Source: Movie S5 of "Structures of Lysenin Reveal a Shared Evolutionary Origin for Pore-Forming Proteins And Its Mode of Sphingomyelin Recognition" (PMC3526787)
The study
The authors study the structure of lysenin, a pore-forming protein from Eisenia fetida known to interact with the membrane lipid sphingomyelin, and test wild-type and point-mutated versions in lipid-binding assays and on living cells.

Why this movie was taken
It is one of a set in which different lysenin versions are added to live Jurkat cells (human T-cell line); here, lysenin with glutamate 128 changed to alanine, about 1 µg/ml. Red: CellMask PM Orange, a membrane label. Green: SYTOX Green, a nucleic acid dye that cannot cross an intact plasma membrane. Red and green overlap appears yellow. Grey: transmitted light (DIC). Single-panel confocal view, 63× objective, 37°C. Images were acquired every 13 s and protein was added about 1 min into the recording; the interval between movie frames is not stated. No clock or scale bar is visible.

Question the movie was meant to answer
Does this lysenin variant affect the cells' membrane integrity, and if so, when and in how many cells?

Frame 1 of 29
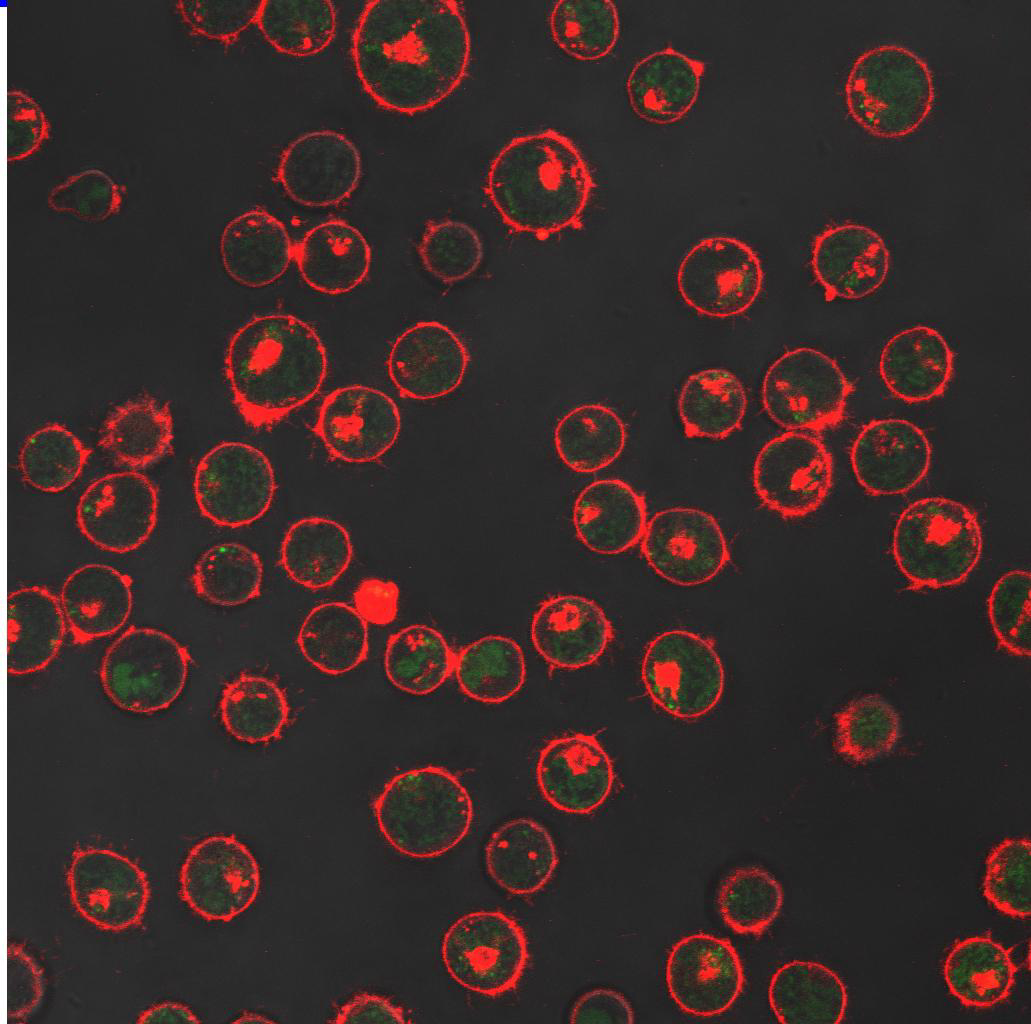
These Jurkat T cells still keep their plasma membranes sealed: in nearly every cell CellMask outlines a continuous rim, while SYTOX Green is only faint and patchy inside. SYTOX fluoresces strongly once it reaches nucleic acid, so an open membrane should show as a bright nucleus, and no cell has one yet. The weak haze and small puncta could be autofluorescence, a little dye taken up by endocytosis, or display gain. A few cells have a stronger, compact patch. In one it forms a crescent like condensed mitotic chromosomes, and two cells joined by a membrane-rich contact both carry one, so these are probably dividing or newly divided cells rather than leaky ones.

The cells are rounded, as suspension lymphocytes are, and many carry fine microvillus-like projections and local membrane caps. CellMask also fills a compact cluster on one side of many cells, probably recycling endosomes near the Golgi that took up the dye with internalised membrane. One small body is filled with CellMask but has no SYTOX signal, so it is more likely an anucleate fragment than a dead cell with its nucleus.

Lysenin's target, sphingomyelin, lies mostly in the outer leaflet of this membrane. From other work, wild-type toxin binds it, oligomerises and inserts as a β-barrel pore (PMC4823867). The experiment asks whether the E128A variant still completes that sequence. If the recording starts here, protein has not yet been added, so this is the resting state.

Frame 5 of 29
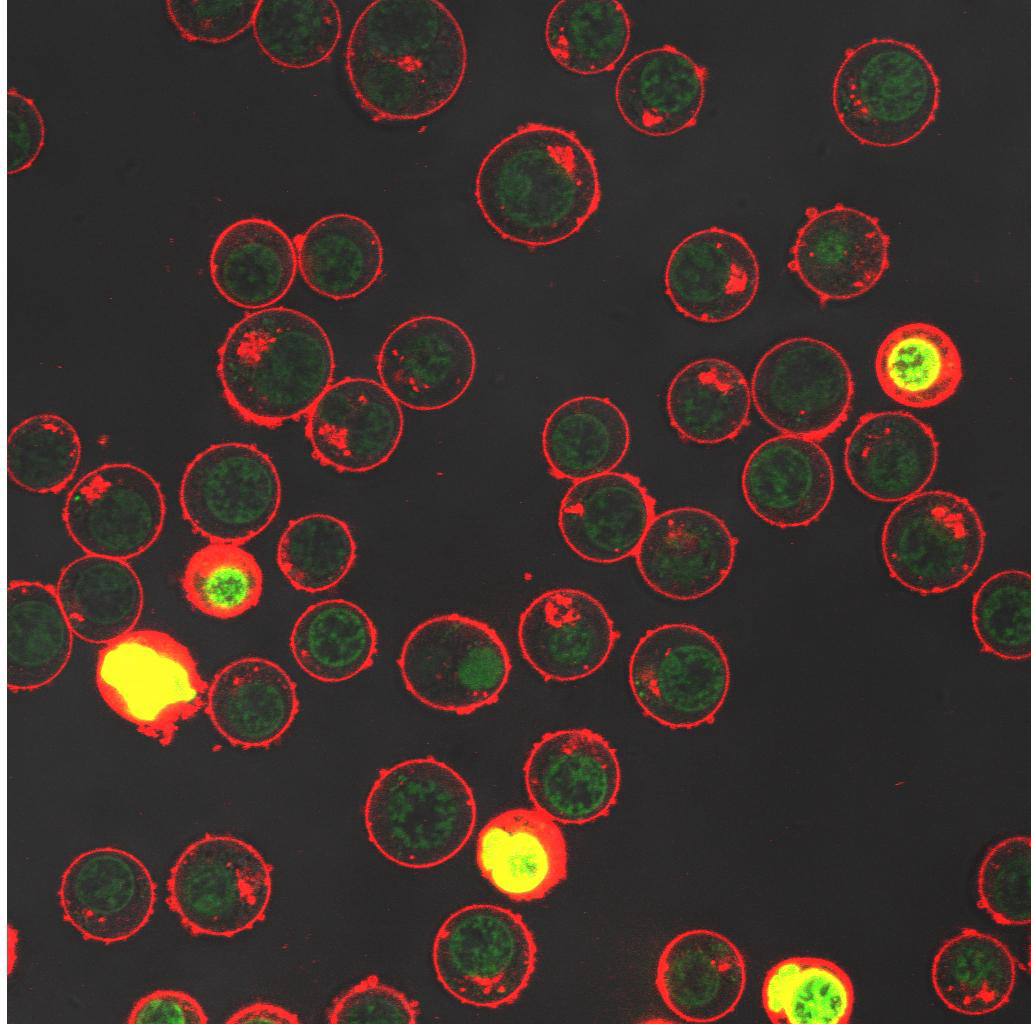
Lysenin E128A has probably arrived and is already making the membrane leak ions. Between frames 2 and 3 about seven loosely held cells and fragments are swept away, as an addition of fluid would do, and the cells left behind are larger at once. Their radius rises about 10% by frame 3 and about 20% by frame 5, roughly a 1.7-fold volume if they are spheres. Their long microvilli shorten into small knobs on a smoother rim. Net solute entry draws in water, and the swelling cell uses membrane stored in its folds. A focus shift could exaggerate the enlargement but would not readily explain the smoothing.

Swelling precedes overt rupture: two cells turn SYTOX-bright in frame 4, then at least four more in frame 5, each between successive frames, with CellMask flooding the interior, probably on internal membranes, though SYTOX bleed-through may add to this. One of the first two is the cell with crescent-shaped, probably mitotic chromatin; its rim also becomes ragged, with shreds of membrane outside. Elsewhere nuclei show only faint SYTOX texture, so most cells still block bulk dye entry.

The two joined cells became one body between frames 3 and 4 and are rounded by frame 5. Their condensed nuclear patches suggest late-dividing daughters whose bridge reopened under swelling; fusion of separate cells is an alternative.

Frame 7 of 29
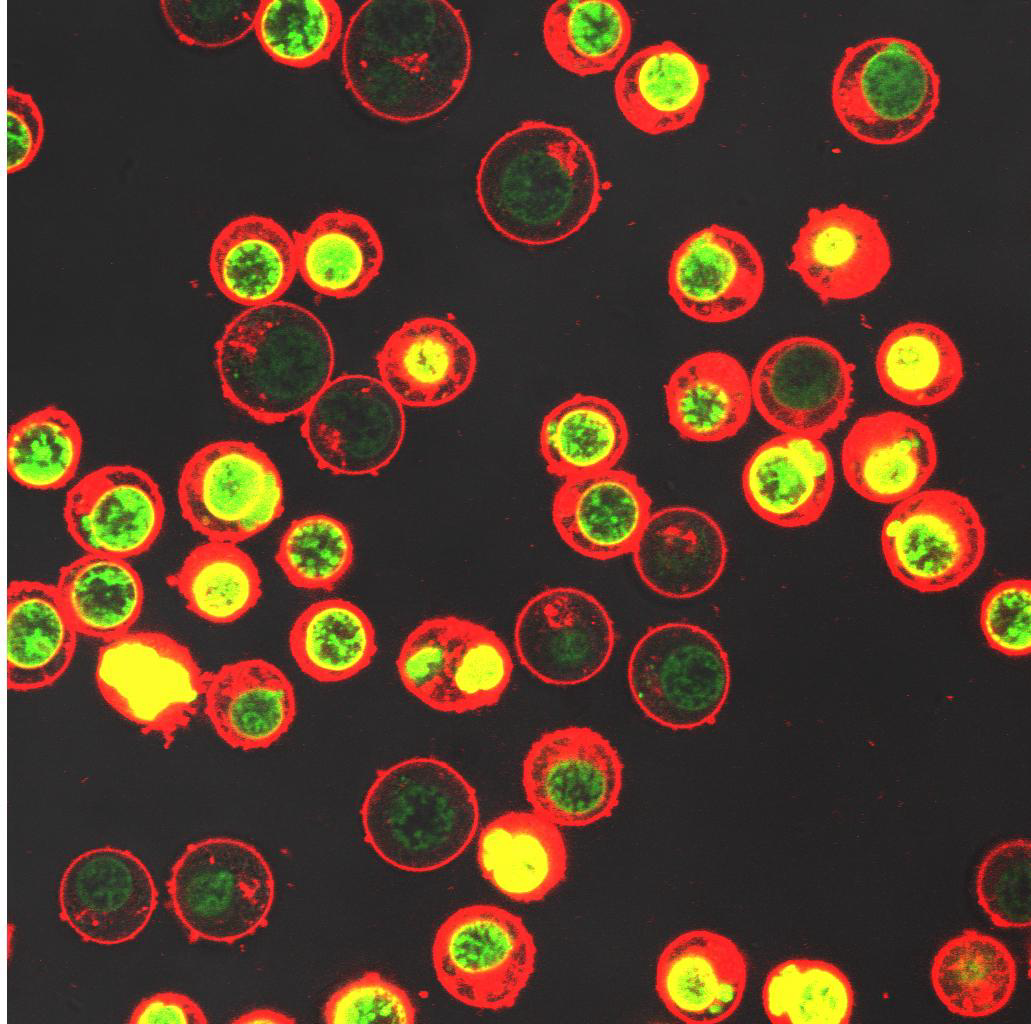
The population has now crossed from swelling into widespread membrane failure: roughly three-quarters of the cells, about 39 of 51, admit SYTOX Green, against a handful before. Touching neighbours differ, so each cell probably fails when its own pore load outruns its ability to repair or compensate. Several of the largest cells still exclude the dye, perhaps because a bigger volume takes longer to equilibrate.

The breach is not equally abrupt everywhere. In most cells both dyes rise in the same frame step, but in several CellMask spreads through the cytoplasm while the nucleus is still dim, and SYTOX brightens a frame later. In those cells the order argues against bleed-through as the main source of the internal CellMask signal, which probably marks ER and nuclear envelope now reachable from inside.

Opened cells largely keep their outlines and stop growing, so the membrane is permeabilised rather than disintegrating. SYTOX outlines patchy chromatin, and some nuclei have bright lobes beside them, possibly herniated chromatin or RNA-rich cytoplasm. E128A-treated cells clearly lose integrity, although attributing this to the toxin needs an untreated control.

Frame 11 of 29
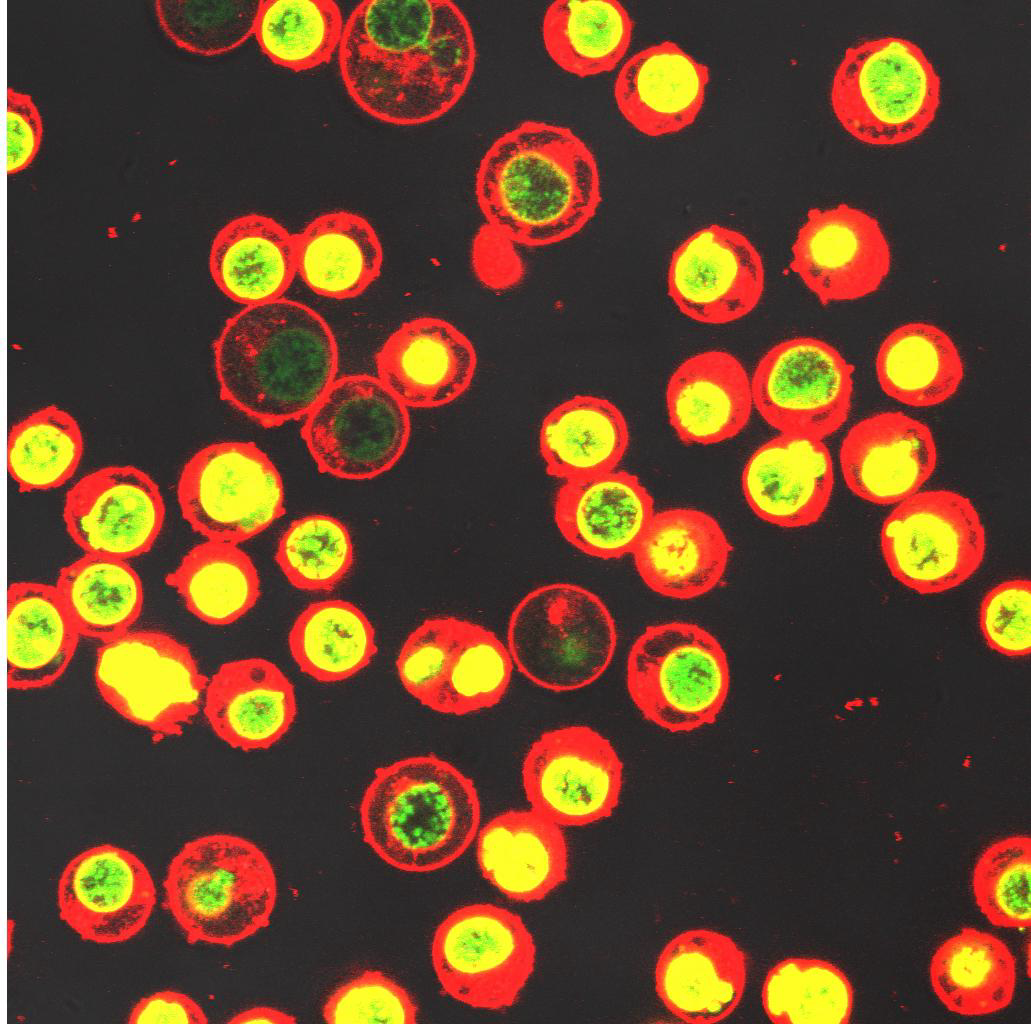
The late cells are now failing one by one, so their earlier resistance was a delay: of roughly a dozen cells excluding SYTOX Green before, only about four still do. Those four have kept swelling, by up to about 8% in radius since frame 7, and their CellMask rims stay thin, as expected if ions and water enter before the membrane admits dye. In the smaller of the two that touch, CellMask has begun to speckle the cytoplasm, so its barrier is probably starting to go. Cells that open stop enlarging and keep their outlines, probably because solutes can now equilibrate. Size alone does not set the timing, which weakens my volume explanation: some of the largest cells opened while mid-sized ones held.

The breach varies in severity and order. One cell flooded with CellMask and SYTOX within a single frame, perhaps through a tear. Two large cells first stained internally and then brightened gradually, more consistent with entry through limited pores. Two others ran the other way, with nuclear SYTOX rising ahead of cytoplasmic CellMask, so the two dyes do not follow a fixed sequence. In cells already open, patchy nuclei keep filling towards saturation, so dye is still binding nucleic acid and repair has not visibly stopped it.

A CellMask-rich, SYTOX-negative body that drifted in is possibly an anucleate, shed bleb; its source is not visible.

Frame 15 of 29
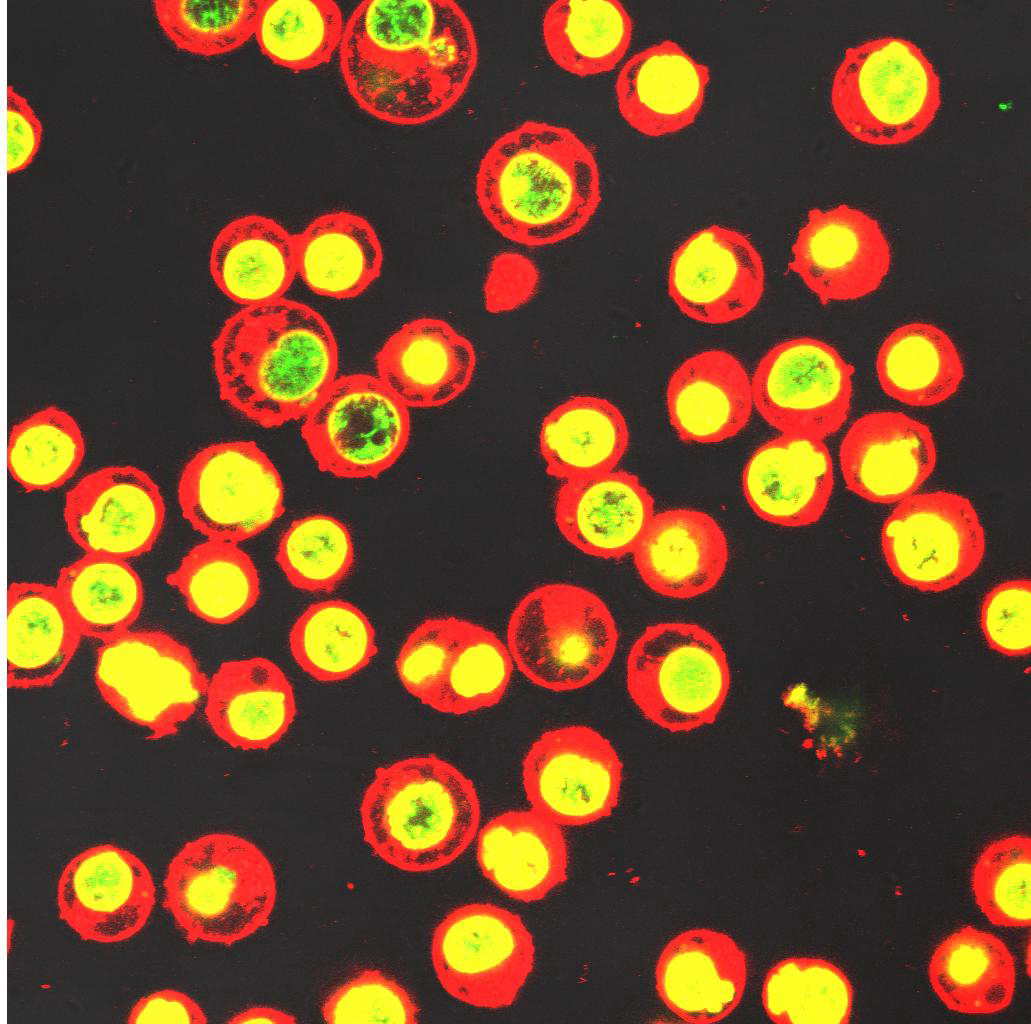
The last four sealed cells have now failed, so every nucleated cell in view admits SYTOX Green and none has proved resistant, only slower. In three of these latecomers CellMask spread through the cytoplasm first, while nuclear SYTOX built up over the next few frames; in the fourth the two dyes rose together. Both patterns are gradual, again favouring progressive entry through limited openings over a single tear. They opened with little further enlargement and kept their outlines.

In the smaller of the two touching latecomers, SYTOX outlines the nuclear edge and internal strands around dark spaces. Chromatin probably lines the envelope there, perhaps clumped by the altered ionic environment; the spaces may be nucleoli or chromatin-poor regions. Nuclei that opened earlier are still filling in, so effective resealing is not evident.

The CellMask-filled body has moved off its large neighbour, leaving a narrow gap, and remains SYTOX-negative, strengthening the anucleate-bleb reading. A ragged fragment carrying both dyes drifted in, probably remains of a cell that disintegrated elsewhere; no cell in view broke up in these frames.

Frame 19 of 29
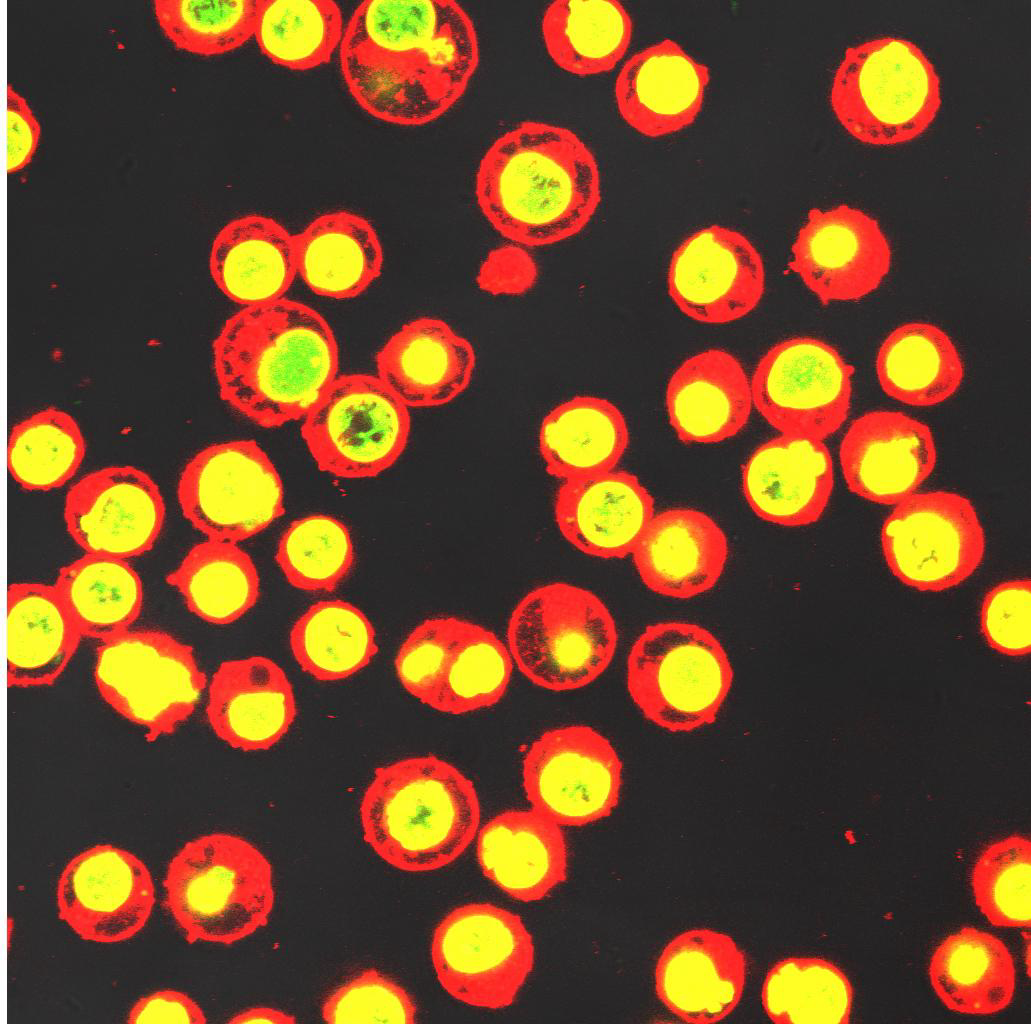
The plasma membranes remain permeable, and the slow step is now loading of the nuclei: SYTOX Green keeps accumulating, most clearly in the cells that opened last. In the largest latecomers, signal spreads inward from the nuclear rim and the patchy interior becomes more even. In their smaller neighbour, the strands brighten while the main dark spaces shrink only partly, so these are probably chromatin-poor regions rather than simply unstained DNA. The very first nuclei to open change little, as expected near dye or display saturation, but many patchy nuclei that opened in the main wave are still filling.

CellMask-channel signal rises with SYTOX inside nuclei, where there is little membrane. That part is probably SYTOX bleed-through, whereas the earlier cytoplasmic CellMask still fits exposed internal membranes.

Cell outlines and sizes hold, so permeabilised cells neither burst nor visibly recover. The SYTOX-negative body changes shape, touches its large neighbour again and then sits just off it, so a tether could hold it there while loose debris drifts past.

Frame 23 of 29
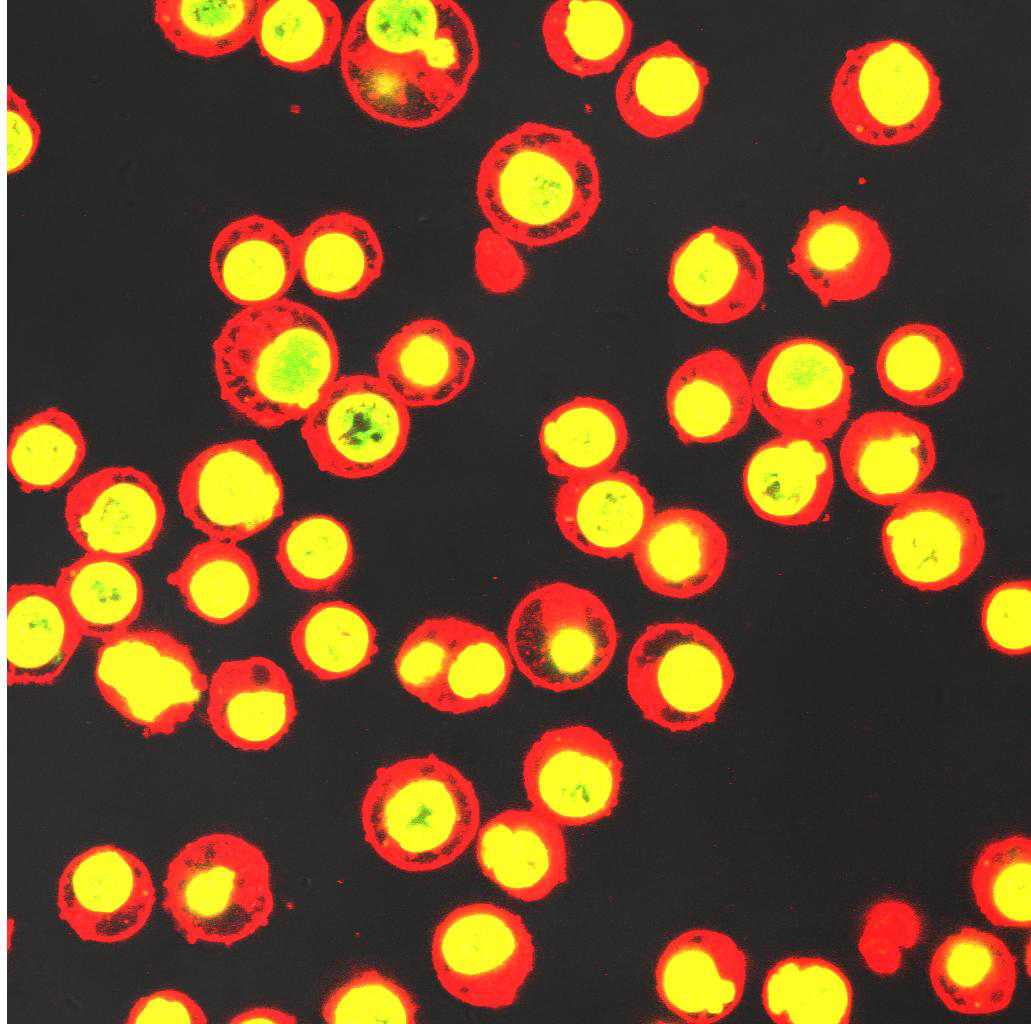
The cells remain permeabilised, and their nuclei are slowly approaching a plateau of SYTOX Green staining. The large latecomers still gain signal inside the nucleus, and several nuclei from the main wave fill a little further, whereas the first to open no longer change, as expected near dye or display saturation. In the smaller latecomer, the main dark spaces persist after prolonged dye access, strengthening the reading that they are chromatin-poor, perhaps nucleolar, regions.

The very large cell with the side lobe also brightens steadily in a second patch apart from its nucleus. This may be another nuclear lobe or nucleus partly out of focus, or RNA-rich cytoplasm, so continued dye entry and slight settling are both possible.

Cell outlines and sizes hold, with no visible recovery or bursting. The SYTOX-negative body elongates but stays against its neighbour, consistent with a tether or adhesion. A second, two-lobed CellMask-filled body without SYTOX arrives from elsewhere, probably another anucleate bleb. Small SYTOX-positive particles pass through, possibly nucleic-acid debris or bacteria; no cell here visibly releases them.

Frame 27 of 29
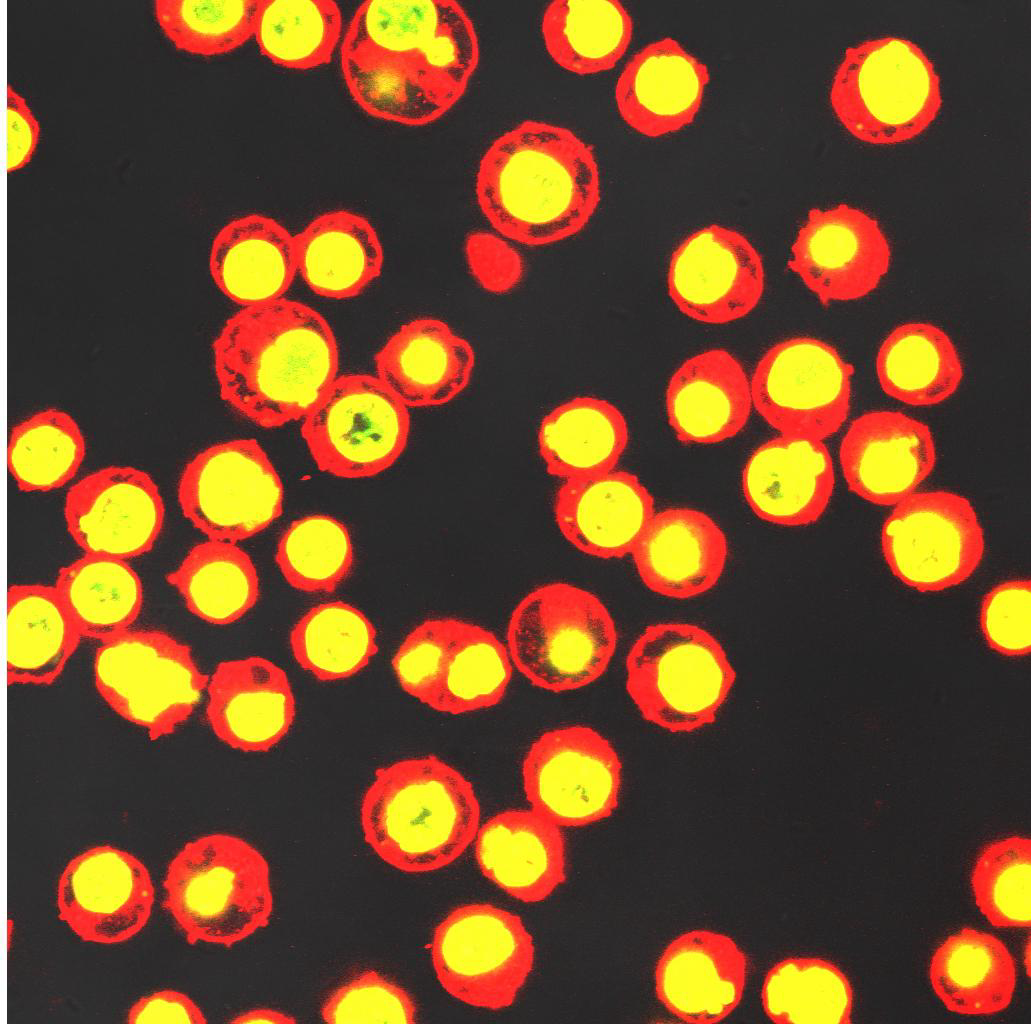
The permeabilised cells are now close to an end state, with only the last nuclear staining still changing. In the largest latecomers and in several other nuclei, the remaining SYTOX-only patches shrink as the CellMask-channel signal catches up. SYTOX is probably near its display limit there, so its bleed-through may be a better guide to continued dye binding, although some CellMask entering the opened nucleus could contribute. The smaller latecomer keeps its main dark spaces, still consistent with chromatin-poor regions.

No nucleus loses SYTOX, and outlines and sizes hold. Retained nuclear dye cannot by itself rule out resealing, because bound SYTOX would stay in place.

The two-lobed CellMask body is carried out of view within two frames, while the other SYTOX-negative body lingers beside its large neighbour. Since a narrow gap now separates them, any link must be a thin tether not resolved here; slow drift is the alternative.

